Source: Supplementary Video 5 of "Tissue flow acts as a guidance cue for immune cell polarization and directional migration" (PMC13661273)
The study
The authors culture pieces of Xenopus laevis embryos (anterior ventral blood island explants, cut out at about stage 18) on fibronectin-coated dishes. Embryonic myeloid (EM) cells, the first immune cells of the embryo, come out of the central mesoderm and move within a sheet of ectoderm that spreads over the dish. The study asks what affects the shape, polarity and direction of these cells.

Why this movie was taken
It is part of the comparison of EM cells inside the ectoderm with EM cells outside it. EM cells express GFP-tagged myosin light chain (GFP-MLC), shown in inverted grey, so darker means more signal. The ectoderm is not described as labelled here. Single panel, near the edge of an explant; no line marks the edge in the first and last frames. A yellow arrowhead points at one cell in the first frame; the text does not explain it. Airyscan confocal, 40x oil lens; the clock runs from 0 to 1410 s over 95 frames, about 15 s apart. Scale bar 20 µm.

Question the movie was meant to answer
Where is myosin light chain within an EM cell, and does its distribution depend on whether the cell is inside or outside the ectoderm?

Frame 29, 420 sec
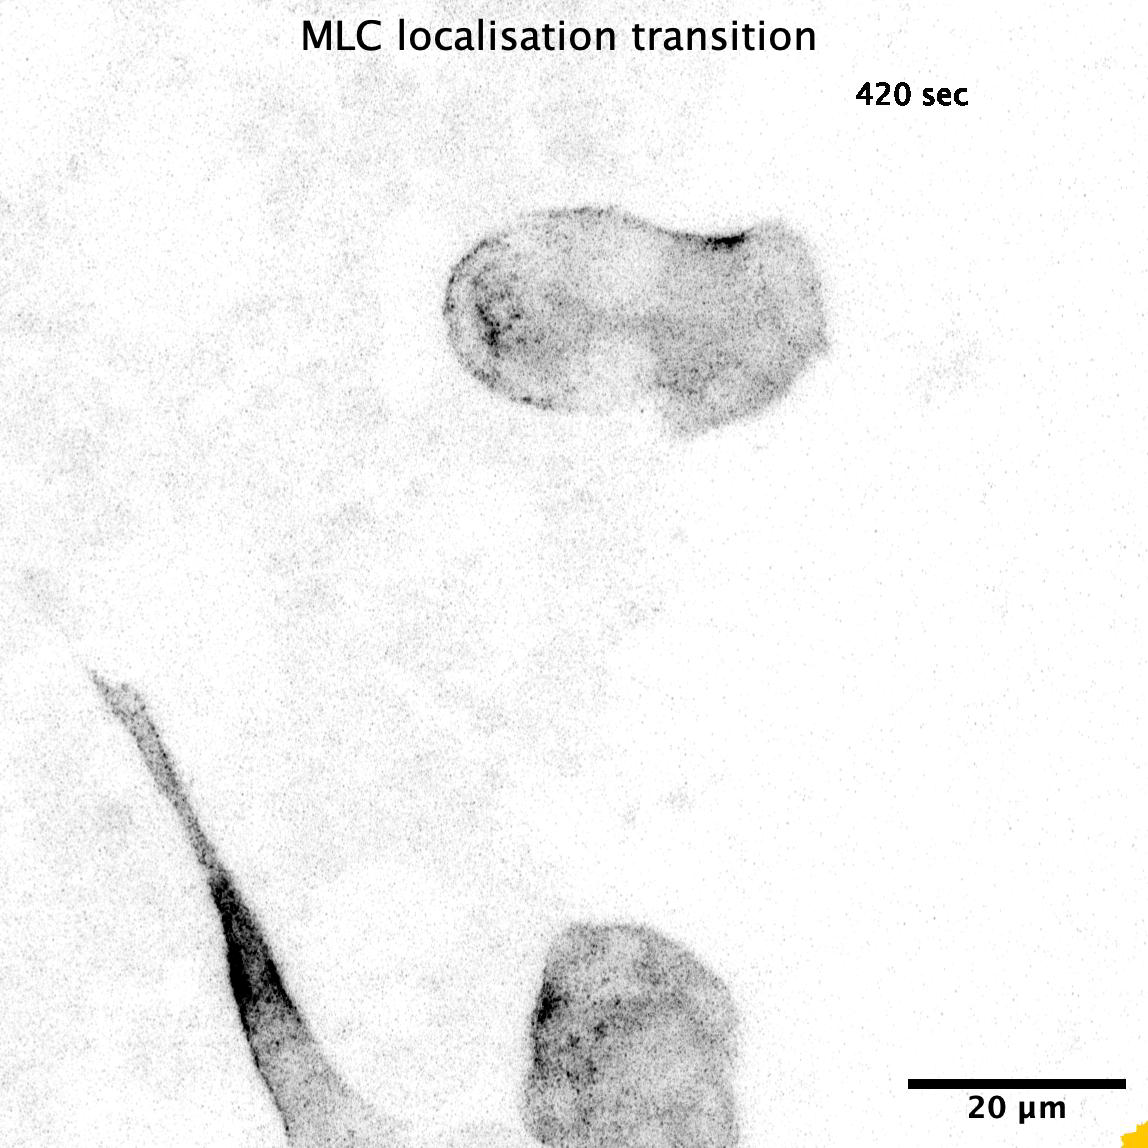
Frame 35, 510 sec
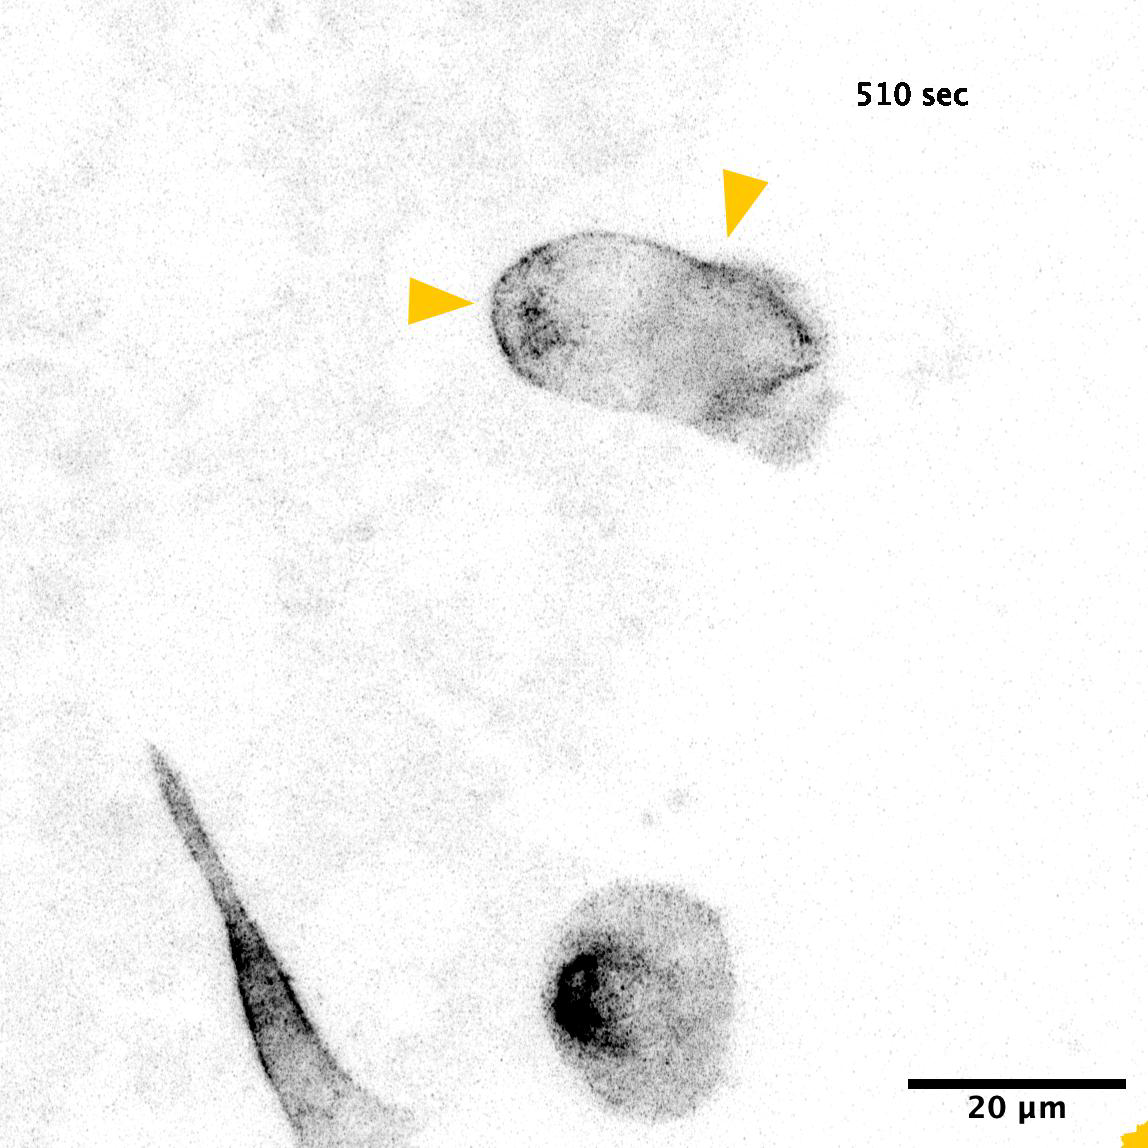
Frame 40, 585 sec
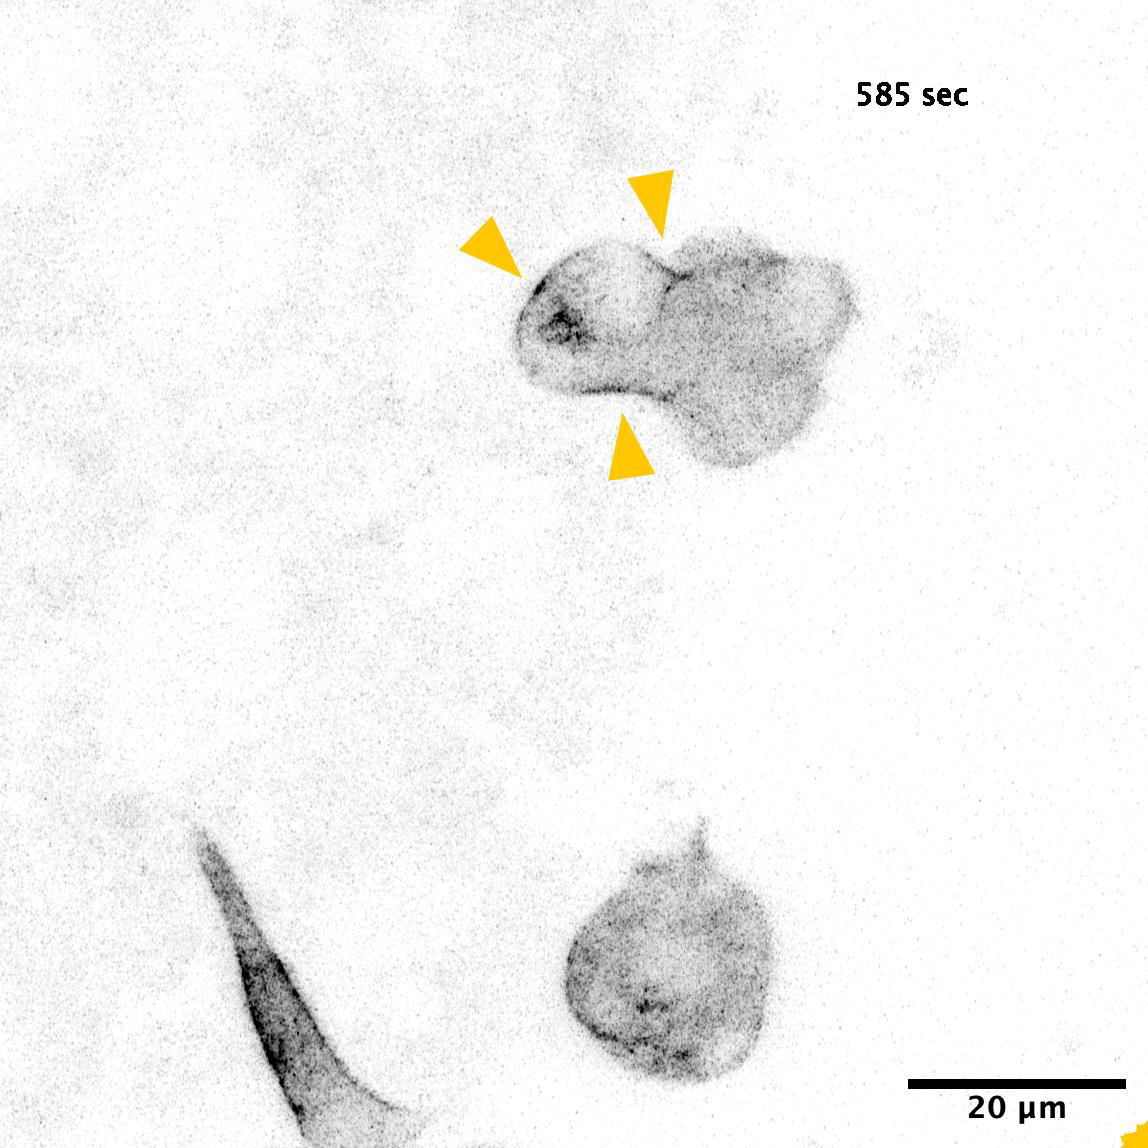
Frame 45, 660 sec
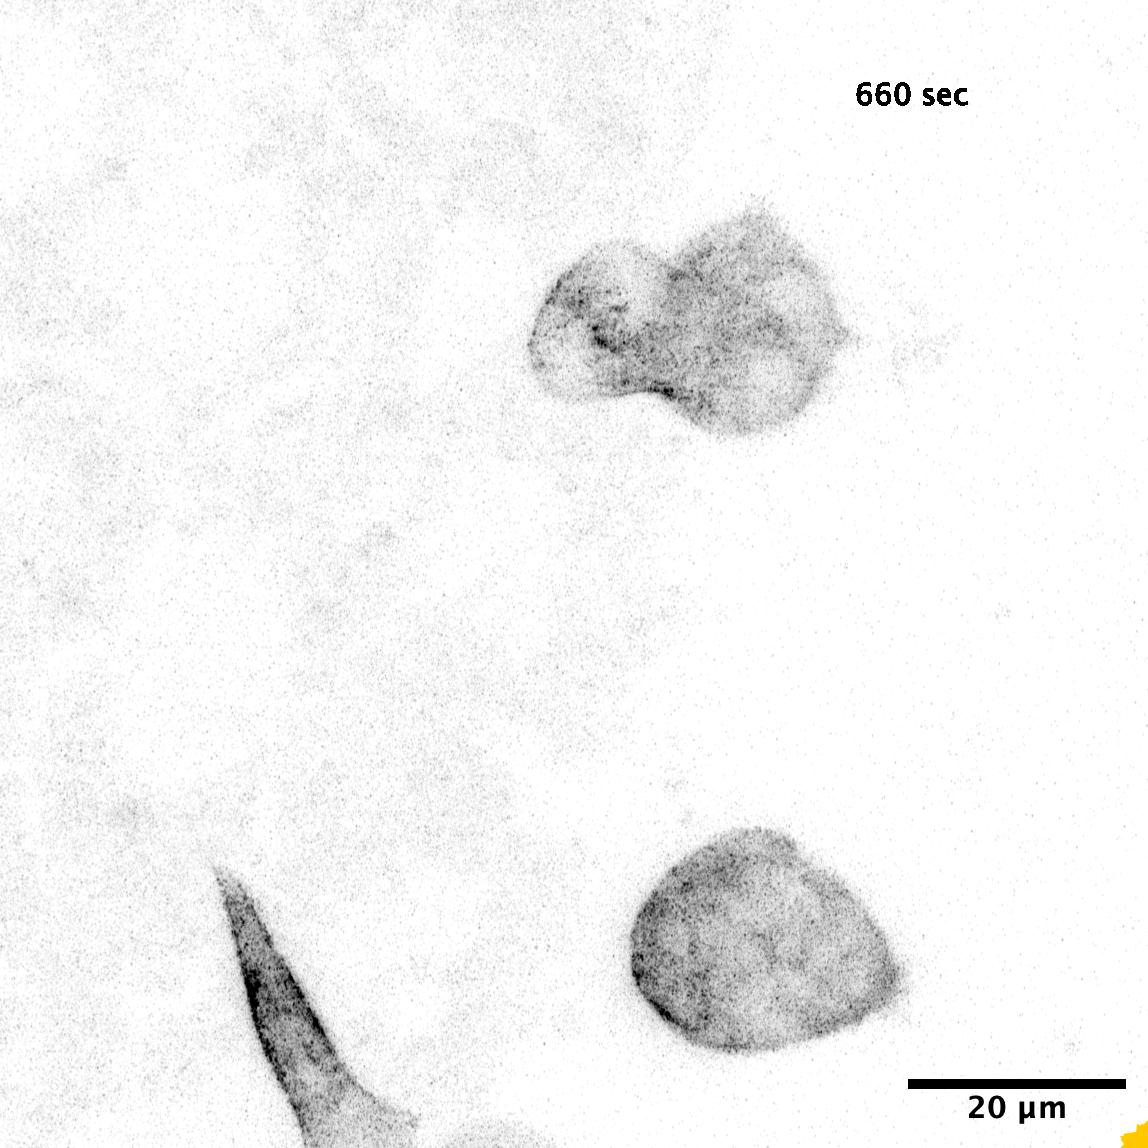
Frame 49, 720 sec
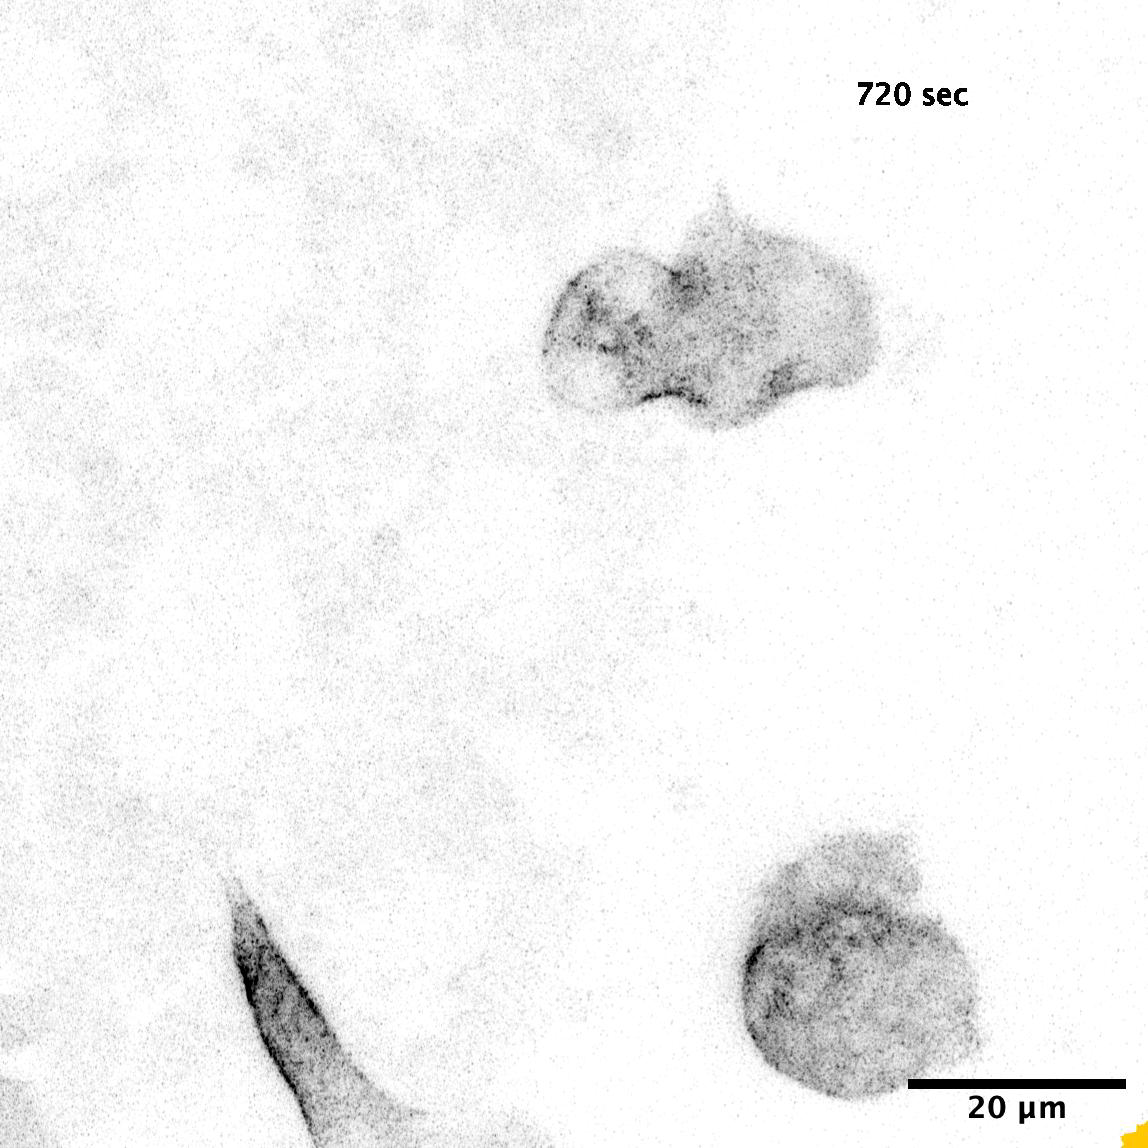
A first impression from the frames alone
The marked cell's myosin keeps returning to the same flank after being lost, so its axis may not be reset at random. Seen: dense MLC lies on this side at 420-480 s, 960 s, about 1080 s, 1230 s, as a small patch at 1320 s, as a strong arc at 1365 s and as patches at 1410 s. The first cap at 0 s was on the same side. In between, MLC was diffuse or elsewhere (opposite neck flank around 675 s, ectoderm-facing side at 1275 s). Inference: short-lived bands that recur at one place suggest a cortical memory (for example residual RhoA, anillin or septin scaffold) or a lasting outside asymmetry such as adhesion, ectoderm contact or fluid-borne cue. This would refine the reading that exit mainly makes polarity unstable: strength would be lost while a preferred site remains. With one cell, chance recurrence is possible.

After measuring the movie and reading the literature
Recurring myosin bands do not show cell memory
In the one frog immune cell measured while leaving the skin sheet, myosin bands form on both sides at shifting positions rather than returning to one preferred site, so the film gives no evidence that the cell remembers its old axis.

What could not be tested comes first: this is one exiting cell, no other movie opened shows an exit at this resolution, the paper's figures were not available, and nothing marks rotation of the cell.

Inside the ectoderm the cell carries a strong myosin cap. The first reader saw later bands come back on one flank and proposed a memory in the cortex.

The bands exist; unwrapping the cortex in all 95 frames shows each above the cell's median. But "the same flank" covers about 120 degrees, from the front lobe at 420-450 s to the rear left at 960 s. The opposite flank was undercounted, with bands at 600-750, about 900 and 1005-1035 s. From 405 to 1035 s the flanks are even, 23 frames to 20; the last six minutes favour the upper flank, 21 to 4, on about five or six events. At the lowest threshold 12 of 17 events are in the upper half. The first cap did not vanish and come back; it slid to the rear and faded. New bands do not preferentially return to the last one's angle, though 7-15 events make this a weak test.

Faint haze shows the ectoderm edge, which the cell straddles until about 1080 s. On the upper flank the band stays nearly still in the dish while the cell moves about 1 um/min, sliding from 0.59 to 0.28 of its length. That speaks against a scaffold fixed to the cell. The lower flank does the reverse: steadier in the cell than in the dish. The margin also moved outward, so early upper bands lie outside it and later ones inside. I therefore do not claim that the margin holds the band.

Bands go with edges that have just withdrawn: after exit, by 0.85 um per frame, against 0.26 um of advance elsewhere. They do not foretell the next movement, and the link fails in some sectors. The third cell keeps its myosin on its left (mean 179 degrees, R 0.88), suggesting a common rear or ectoderm-facing direction.

Seen: real bands, both flanks, shifting positions. Untested: what recruits them. Memory is not supported, nor excluded. Edge withdrawal and shape change during exit are the likelier account. The paper's text already says polarized becomes scattered; myosin in tail retraction and cortical contractility fluctuations are known.

Deciding test: many exiting cells, a labelled ectoderm and a nuclear mark, with band position measured against the margin of the same frame and against the cell.

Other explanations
Cortical memory (RhoA, anillin or septin remnant): for, 21 of 25 late frames favour N and 12 of 17 events lie in the upper half; against, even flanks in 28-70, a N band that slides along the cell, null return tests. Cell rotation unknown and tests weak, so not excluded. 0.1.
Lasting outside asymmetry (ectoderm contact, adhesion, soluble cue): the third cell keeps W-sided myosin (mean 179 degrees, R=0.88, 42 strong frames; 13 uncut frames 203 degrees, R=0.98), a shared rear/ectoderm-facing direction; its lower part is often cropped. 0.15.
Myosin held where the tissue margin crosses the cell: suggested by the N flank, contradicted by the S flank and by the moving margin. See novel case; 0.15, overlapping the best account.
Rearward cortical flow carrying bands back: would fit the first cap and the N band; S drifts the other way; flow not measured.
Rear polarity jitter: band with anti-motion cosine 0.53, circular-shift null 0.34 +/- 0.06, but 75% of strong frames lie N of rear. Partial.
Chance: the late N bias rests on about 5-6 events; not excluded.
Artefact: bands persist or move coherently, arrowheads masked, no splice or focus jump in frame differences. Unlikely.

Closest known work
PMC13661273 (opened): same movie, polarized-to-scattered MLC. Left as new: only a per-frame account of one cell, with both flanks and dish position measured.
PMC8595366 (opened at passages), nearest to the memory idea: some neutrophils regain original polarity after transient optogenetic stimulation, and directional memory is discussed; here no memory is shown.
PMC3634075 (opened at passages), nearest to tissue exit: neutrophil myosin II is needed to retract the tail when leaving under the endothelium; no band held at a pore in the passages read.
PMC8942371 (abstract and introduction): high RhoA-GTP precedes retractions; here myosin goes with past, not upcoming, withdrawal after exit.
PMC4328143 (opened at passages): stochastic cortical contractility fluctuations in unpolarized progenitors; fits short scattered bands, no tissue exit.
PMC10635396 (abstract only): bleb necks in confined monocytes.

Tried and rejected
Memory by autocorrelation and band-return tests: null, low power. N preference in frames 28-70: even. Margin-held band on both flanks: failed on S and against the moving margin. Rear-only explanation: partial. Band before the next withdrawal: null after exit in frames 28-95. Third cell after frame 48 dropped, scale bar in its mask. First unwrapping run printed nothing, repeated at half resolution. N edges retracting with more bands than S edges (0.22 vs 0.06, frames 71-95) rests on few events. Searches for a myosin ring at a transmigration pore found nothing closer.

